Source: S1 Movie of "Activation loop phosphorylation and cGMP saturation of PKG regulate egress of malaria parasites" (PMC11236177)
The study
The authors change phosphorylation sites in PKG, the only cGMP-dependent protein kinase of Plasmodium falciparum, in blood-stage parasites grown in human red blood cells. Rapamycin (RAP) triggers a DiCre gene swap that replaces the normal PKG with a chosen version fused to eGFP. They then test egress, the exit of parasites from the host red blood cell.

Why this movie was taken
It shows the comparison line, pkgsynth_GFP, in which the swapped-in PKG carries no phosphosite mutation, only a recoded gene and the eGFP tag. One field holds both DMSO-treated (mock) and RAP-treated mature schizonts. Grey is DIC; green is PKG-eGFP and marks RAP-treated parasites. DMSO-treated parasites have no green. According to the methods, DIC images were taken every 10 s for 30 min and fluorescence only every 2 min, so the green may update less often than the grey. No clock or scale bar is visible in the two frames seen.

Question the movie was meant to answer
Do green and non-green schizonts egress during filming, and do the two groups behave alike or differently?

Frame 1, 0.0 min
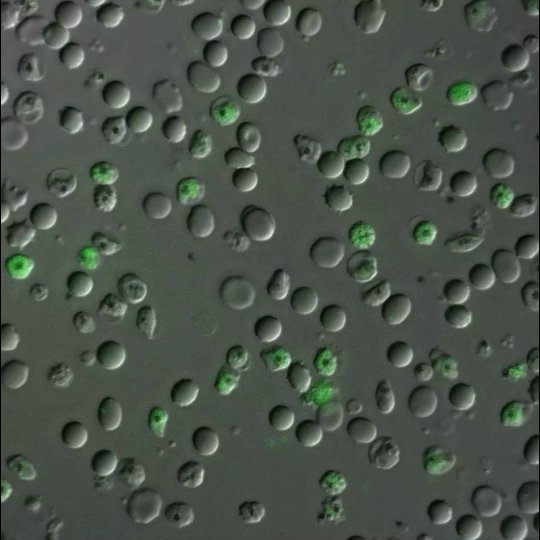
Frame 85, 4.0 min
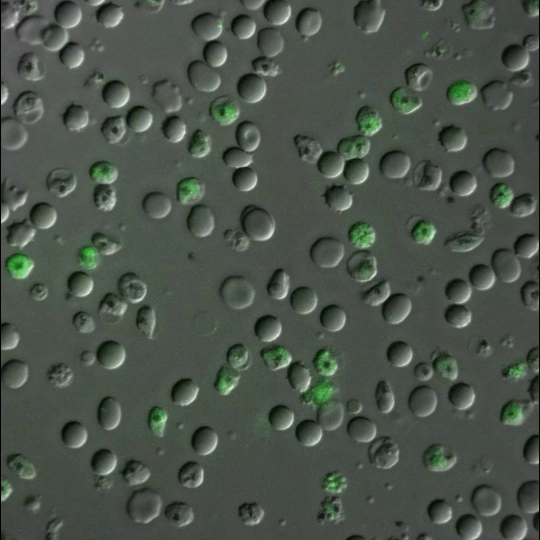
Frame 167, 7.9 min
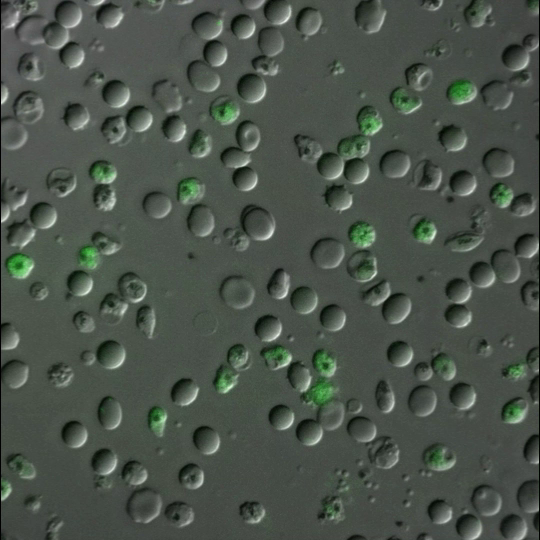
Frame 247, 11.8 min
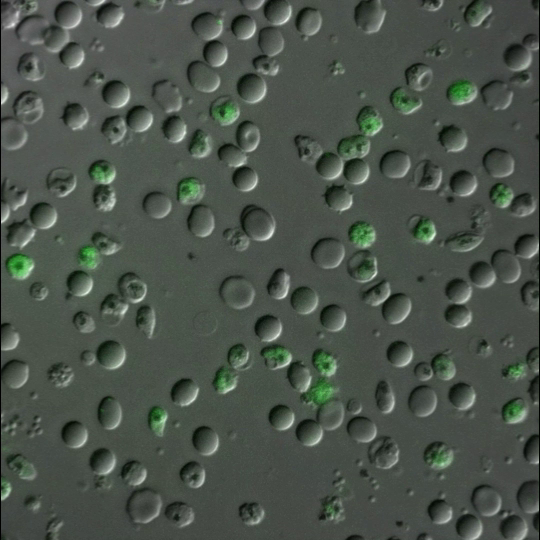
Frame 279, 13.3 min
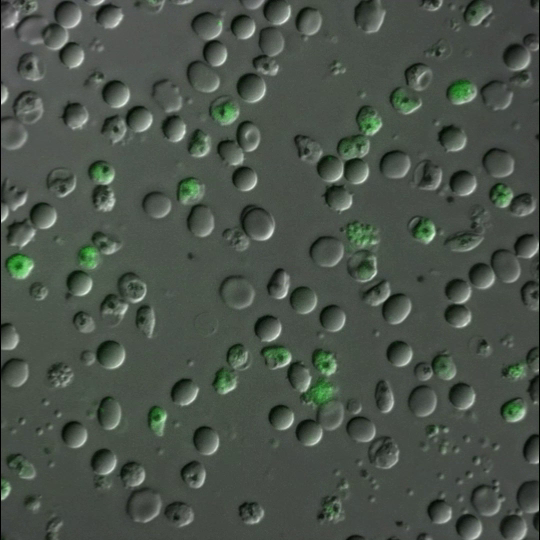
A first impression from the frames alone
A labelled schizont's host cell collapses in stages without egress. Seen: a faint pale crescent of host cell lies beside a compact labelled parasite until about 9 min. From about 10 min the crescent is sharper and brighter-edged. At about 16-22 min it is a small round bleb. From about 23 min the bleb is flattened or drawn in, and the outline is angular, almost star-shaped, with the dark centre retained. No merozoites leave. The change starts before the third schizont opens at 13.3 min, so the spray of neighbouring merozoites did not start it. Established: egressing schizonts usually round up and, in other work, the red cell membrane becomes leaky shortly before it breaks. Inference: the host membrane may have become leaky, sealed into a bleb and then shrink-wrapped the merozoites, either as a very slow route to egress or as a stalled one. The notes covered only the early crescent-to-bleb step.

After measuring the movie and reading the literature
Infected red cell shrinks but does not burst
In one malaria-infected red cell, the pale leftover part of the host cell shrank to about 40% of its starting area, most of it within about five minutes, and became a small lasting bleb, yet no parasites were seen to escape in the fifteen minutes that followed.

What is missing comes first: there is no membrane marker, no dye for leaky red cells, no depth series and no film past 30 minutes. Cause and fate are therefore untested, and the first reader's story of leak, reseal and shrink-wrap cannot be judged here.

What is seen is one event in one cell. A malaria schizont fills only part of its red cell, and here the leftover host compartment shows as a pale crescent. It holds at about 160 square pixels for seven minutes and sits near 140 until 11 minutes. It then falls to 65 by 14.7 minutes, closing into a dark-rimmed bleb that is still present at 30 minutes, at about 53. Of four pale remnants that could be measured in this movie, only this one shrank; two others could not be measured, and the controls were noisier than the target. So the first reader was right about crescent to bleb, but it is mainly one step, the bleb is not finally lost, and part of the angular outline coincides with passing or settled merozoites.

Could it be a change of view? During the main fall the parasite's texture matches with a turn of 5 degrees or less, and field drift is below half a pixel. Against this, the two smaller drops, near 7 and 24 minutes, coincide with shifts of the cell, so about a quarter of the total may be viewpoint. The neighbour opens between 13.2 and 13.6 minutes, after 54-63% of the loss, so it did not start the event. A stray merozoite touching at 9.9 minutes might have.

What might it mean? Shrinkage of red-cell cytoplasm is a known pre-egress step of about seven minutes (PMC3564835). Here no release follows for 15 minutes, the parasite does not clearly round, and the merozoite motion that marks vacuole rupture in the SERA6 type of stall is absent (PMC8167364). I did not measure such shrinkage in any of the seven cropped cells that egressed, and two others became rounder without egressing. A single failing cell losing volume is slightly likelier than a stalled egress attempt.

The paper says only that this line egresses normally, and its figure of this experiment shows a rupturing schizont. No clear repeat was found in four other movies, screened coarsely. A likely precedent on host cytoskeleton collapse could not be opened.

Verdict: probably real, a single case, a variant of known host-cell shrinkage, cause open. Deciding it needs longer filming with vacuole and red-cell membrane markers and a leak dye, counting how often shrinkage is not followed by rupture.

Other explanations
1) Single ailing or leaky cell losing volume: fits everything seen; 3 of 3 measurable neighbours did not shrink, so not a field-wide effect, but nothing tests death or leak. 0.45.
2) Slow or stalled egress step: see best explanation. 0.35.
3) Stray merozoite contact: one lies against the lower left at 9.9 min and others drift near the right side at 11.4-13.9 min, close to the start of the decline. Not excluded. ~0.1.
4) Change of view: main drop occurs at 0-5° interior rotation, but the two smaller drops coincide with shifts, and a cap sliding under a still parasite needs z to exclude. ~0.1.
5) Field drift or focus: drift ≤0.4 px and sharpness steady during the collapse. <0.03.
6) Neighbour's egress as starter: 54-63% of the loss precedes its opening. Rejected as starter; it may have added to the later part.
7) Stall after vacuole rupture (SERA6/MSA180 type): expects sudden merozoite visibility and motility; not seen. <0.05.
Rivals 3, 4, 5 and 7 share the 0.20 'other'.

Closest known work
PMC3564835 (passages opened) is nearest: erythrocyte cytoplasm shrinks before egress, lasting 6.8±0.6 min (n=55). Same: host compartment reduced over minutes around an intact parasite mass. Differs, and all that is left as new: in 1 cell no egress follows within 15 min and a closed bleb persists.
PMC11731718 (passages opened): rounding-up as first egress step; says volume measurements refuted vacuole swelling. The target does not clearly round.
PMC8167364 (passages opened): SERA6/MSA180 loss stalls after vacuole rupture and membrane poration, with mobile merozoites; not seen here.
PMC5612957 (passages opened): membrane perforation shortly before egress; heparin traps merozoites. No comparable marker here.
Hale 2017 (PMC5380091): not in the open collection; its title names rapid host erythrocyte cytoskeleton collapse and it is an unread possible precedent.

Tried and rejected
First crop was misplaced. Whole-cell outline segmentation merged with passing merozoites after 10 min, so outline area and roundness are unusable, and the 'star' shape is not quantified. Replaced by watershed of the pale region (one failed image at 24.3 min). Automatic pigment finder jumped to the dark rim and was not used. In a check c3 failed, c5 was contaminated by merozoites, and c1 was noisy early. An S2 cell turning angular was not accepted as a repeat. Several hand-typed S2 coordinates in a check missed cells. My earlier draft said interior match stayed at or above 0.95 at 1-2 min lags; this was wrong (0.927 at 0-2 min, 0.947 and 0.949 from 24 min) and is corrected.

